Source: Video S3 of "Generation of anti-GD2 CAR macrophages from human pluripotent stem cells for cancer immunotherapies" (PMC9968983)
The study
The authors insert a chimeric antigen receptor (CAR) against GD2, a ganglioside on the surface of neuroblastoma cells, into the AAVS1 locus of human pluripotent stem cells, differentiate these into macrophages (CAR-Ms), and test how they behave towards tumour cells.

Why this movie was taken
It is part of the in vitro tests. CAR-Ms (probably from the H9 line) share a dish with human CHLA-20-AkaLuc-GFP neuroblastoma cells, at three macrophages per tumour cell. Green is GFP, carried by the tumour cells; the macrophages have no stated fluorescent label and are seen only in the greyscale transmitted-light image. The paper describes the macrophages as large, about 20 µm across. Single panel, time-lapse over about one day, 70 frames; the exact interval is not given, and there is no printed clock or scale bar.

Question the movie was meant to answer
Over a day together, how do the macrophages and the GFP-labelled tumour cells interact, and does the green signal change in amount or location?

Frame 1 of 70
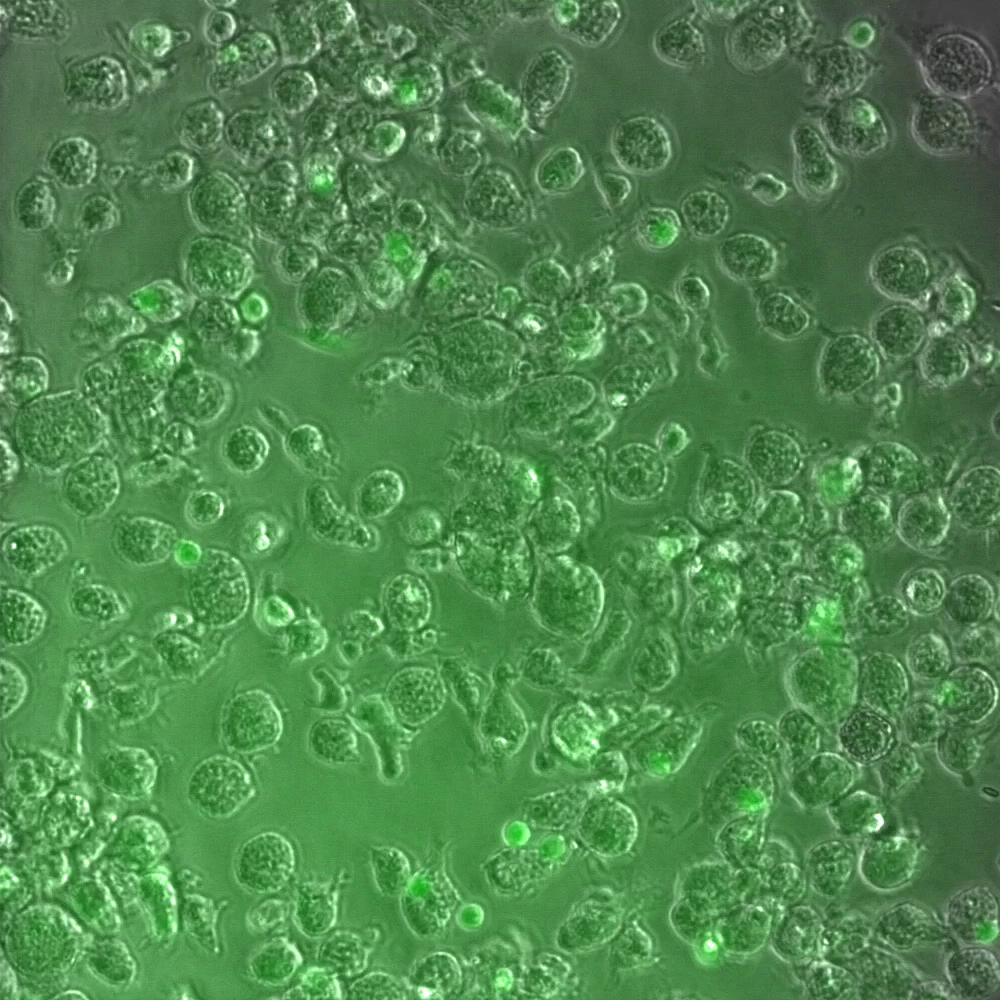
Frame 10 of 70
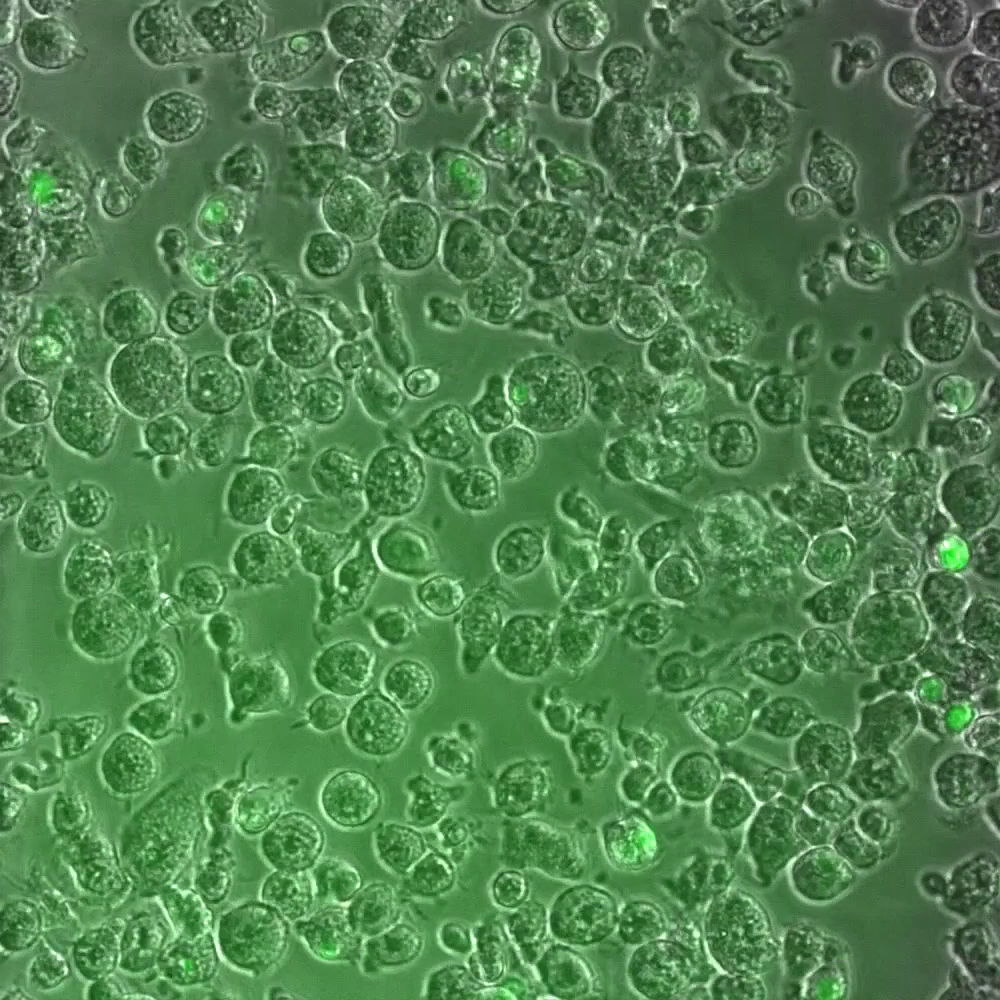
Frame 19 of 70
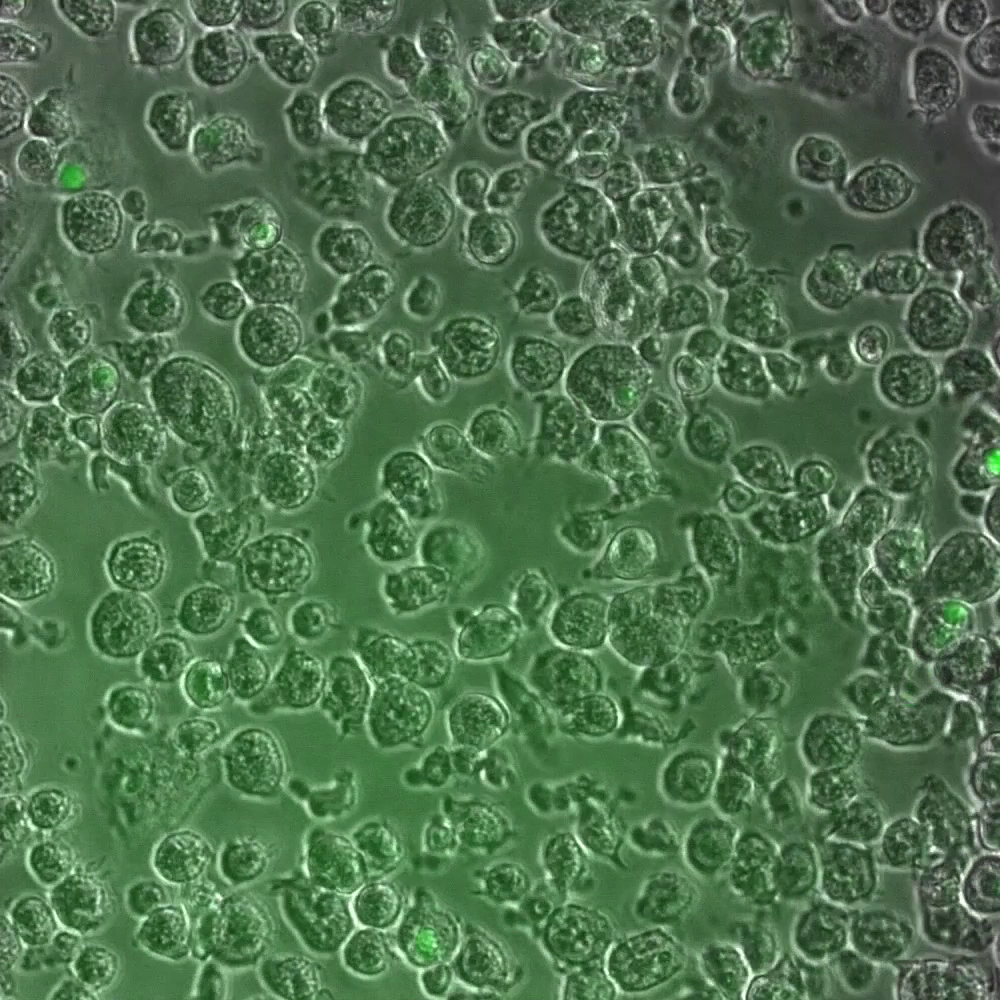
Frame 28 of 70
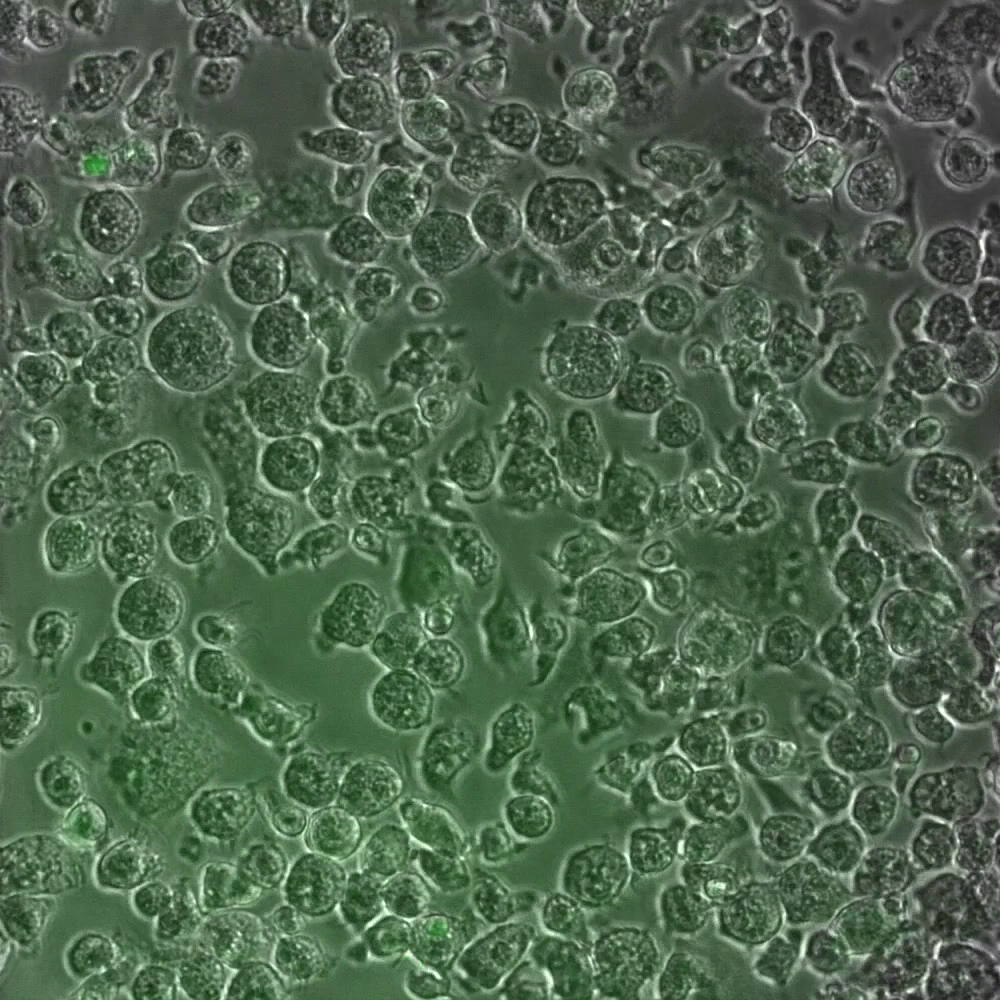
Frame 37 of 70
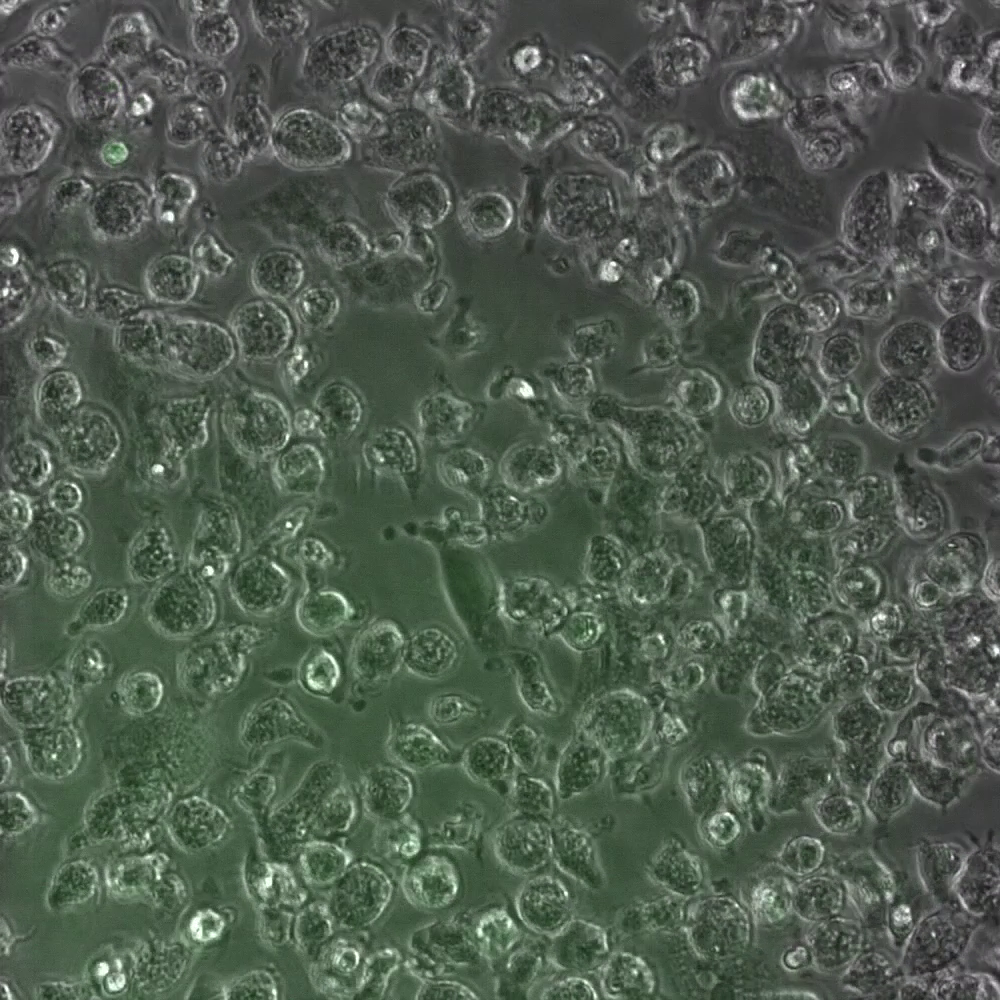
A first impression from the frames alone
A GFP body stays beside the same macrophage-like cell for several frames, then its GFP is gone: the nearest thing here to contact followed by loss. Seen: in the close-ups of frames 1, 2, 4 and 6, a small GFP body keeps a rounded granular cell as its close neighbour while both shift across the field. In frame 6 the GFP is still compact, but the bright rim around it is less clear. By frame 8 no distinct GFP is left at the expected place. Inference: GFP loss within about two frames, after sustained contact, fits killing with leakage of cytosolic GFP, or uptake followed by acid quenching. Bleaching is a poor fit, because other bodies stay bright much longer. The notes say no free body could be followed through capture to fading; this one can be followed through contact to loss, but the engulfment itself is not visible and a focus change could hide the body.

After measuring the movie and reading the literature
Tumour remnant probably fades inside a macrophage
One green tumour-cell remnant, read as sitting beside a macrophage until it vanished, probably lay inside a different, smaller cell all along and dimmed by about 70% over 40-60 minutes, although the pictures cannot prove it was inside or that it is the same body after the dimming began.

What cannot be tested comes first: the movie has no membrane dye, z-stack, pH-stable label or death dye. Whether this body is inside a macrophage, and why its GFP fades, is inferred. It is one body.

In this dish, macrophages carrying an anti-GD2 receptor clear GFP-labelled neuroblastoma cells. The first reader saw a green body beside a granular macrophage-like cell, then no green by frame 8.

I followed it in every frame, 20 min apart. It is plain in frames 1-6, and a granular neighbour stays 44-55 pixels away, centre to centre. Integrated green is 18-28 thousand to frame 6, 9.8 at frame 7, 5.9 and 6.9 at frames 8-9, and within noise at frame 10. So there is a fade with a residue at frame 8, not complete absence.

The partner is probably misidentified. The 'bright rim' is the outline of another small cell with granular, non-green cytoplasm, and the GFP fills an off-centre part of it. In unblinded galleries about 11 of 24 panels in this movie (3 being this body) show GFP in part of a larger outline, against about 1 of 24 in the wild-type control. The authors' Figure 4D marks the same look as phagocytosis. I therefore read it as already engulfed or nearly so, with the neighbour a likely bystander: about 62%.

Several measurements go against me. The spot moves 38 and 45 pixels in the two fading steps, against 10-24 before. A second weak spot appears 56 pixels away at frame 7, so a split or swap is possible. Brightness already fell 36% between frames 1 and 2. No spot of comparable brightness lies within 130 pixels at frames 7-9, which argues against simple escape.

Bleaching is unlikely: background fell 7%, and wild-type bodies kept a median 1.07 of their signal over frames 1-9 against 0.14 here. Losses over 65% occurred in 11 of 16 bodies here and 5 of 31 in the control, by automatic tracking not checked by eye. Local sharpness did not fall.

The source paper already reports engulfment within 1 h and elimination in a day, citing this video; Figure 3, Figure S1 and the supplementary text add no time course. Filmed engulfment of tumour cells is known elsewhere (PMC4622648, PMC6008046, PMC13669678, PMC5617392). What remains new is one brightness trace, least secure where it matters. This is an ordinary instance of the paper's own result.

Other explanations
(1) The rimmed cell is a dying tumour cell with GFP in part of it, killed by the granular neighbour and leaking (first reader's view): about 17%. For: contact for 6 of 6 frames; sudden loss. Against: WT tumour bodies fill their outlines (about 23 of 24 panels); this one has granular GFP-free cytoplasm.
(2) Broken track: the body moved, split, was covered or left focus between frames 6 and 8: about 18%. For: 38-45 px jumps, crowded frame 7, second spot of 6.8k. Against: no spot of at least 15k within 130 px; sharpness not lower.
(3) Bleaching or display scaling: <3%. Background -7% while the spot fell about 70%; WT median ratio 1.07 over the same frames; another compact CAR-movie body lasted to about frame 50.
(4) Channel offset: low. Free round bodies in CAR frame 1 and WT have centred GFP.

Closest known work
Nearest: the source, PMC9968983 (opened): same cells, uptake by 1 h, dim and bright engulfed GFP spots at 6 h, elimination in a day; differs only in not following one body. What is left as new: one single-body brightness trace.
PMC4622648 (opened): live imaging every 20 s, one macrophage engulfing 5 tumour cells in about 15 min; antibody-driven, dyes not GFP.
PMC6008046 (opened): CAR macrophages bite and swallow Raji cells; mCherry-CAAX, murine lines.
PMC13669678 (opened): CAR-macrophage engulfment, 10-min intervals, far-red labels; no fade kinetics in the part read.
PMC5617392 (opened): live lymphoblasts engulfed, then die inside; JC-1.
PMC7656711 (opened): iPSC CAR-macrophage phagocytosis, confocal and flow, no fade time.
PMC3931630 (abstract only): acid quenching and degradation of tags in lysosomes.

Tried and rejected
First script failed. Whole-frame phase correlation gave unstable shifts, so local maxima were followed. Spot-survival ratios with crude matching (36% of 191 CAR steps and 19% of 743 WT steps halving) are biased by crowding; replaced by the per-body tracking of a check, which is still automatic. The second body's gallery was blank and redrawn. Viewing green alone does not isolate GFP; green minus red was used. Bleaching and focus loss not favoured. 'Complete loss by frame 8' and 'steady plateau' dropped after measurement. Searches found no closer match.

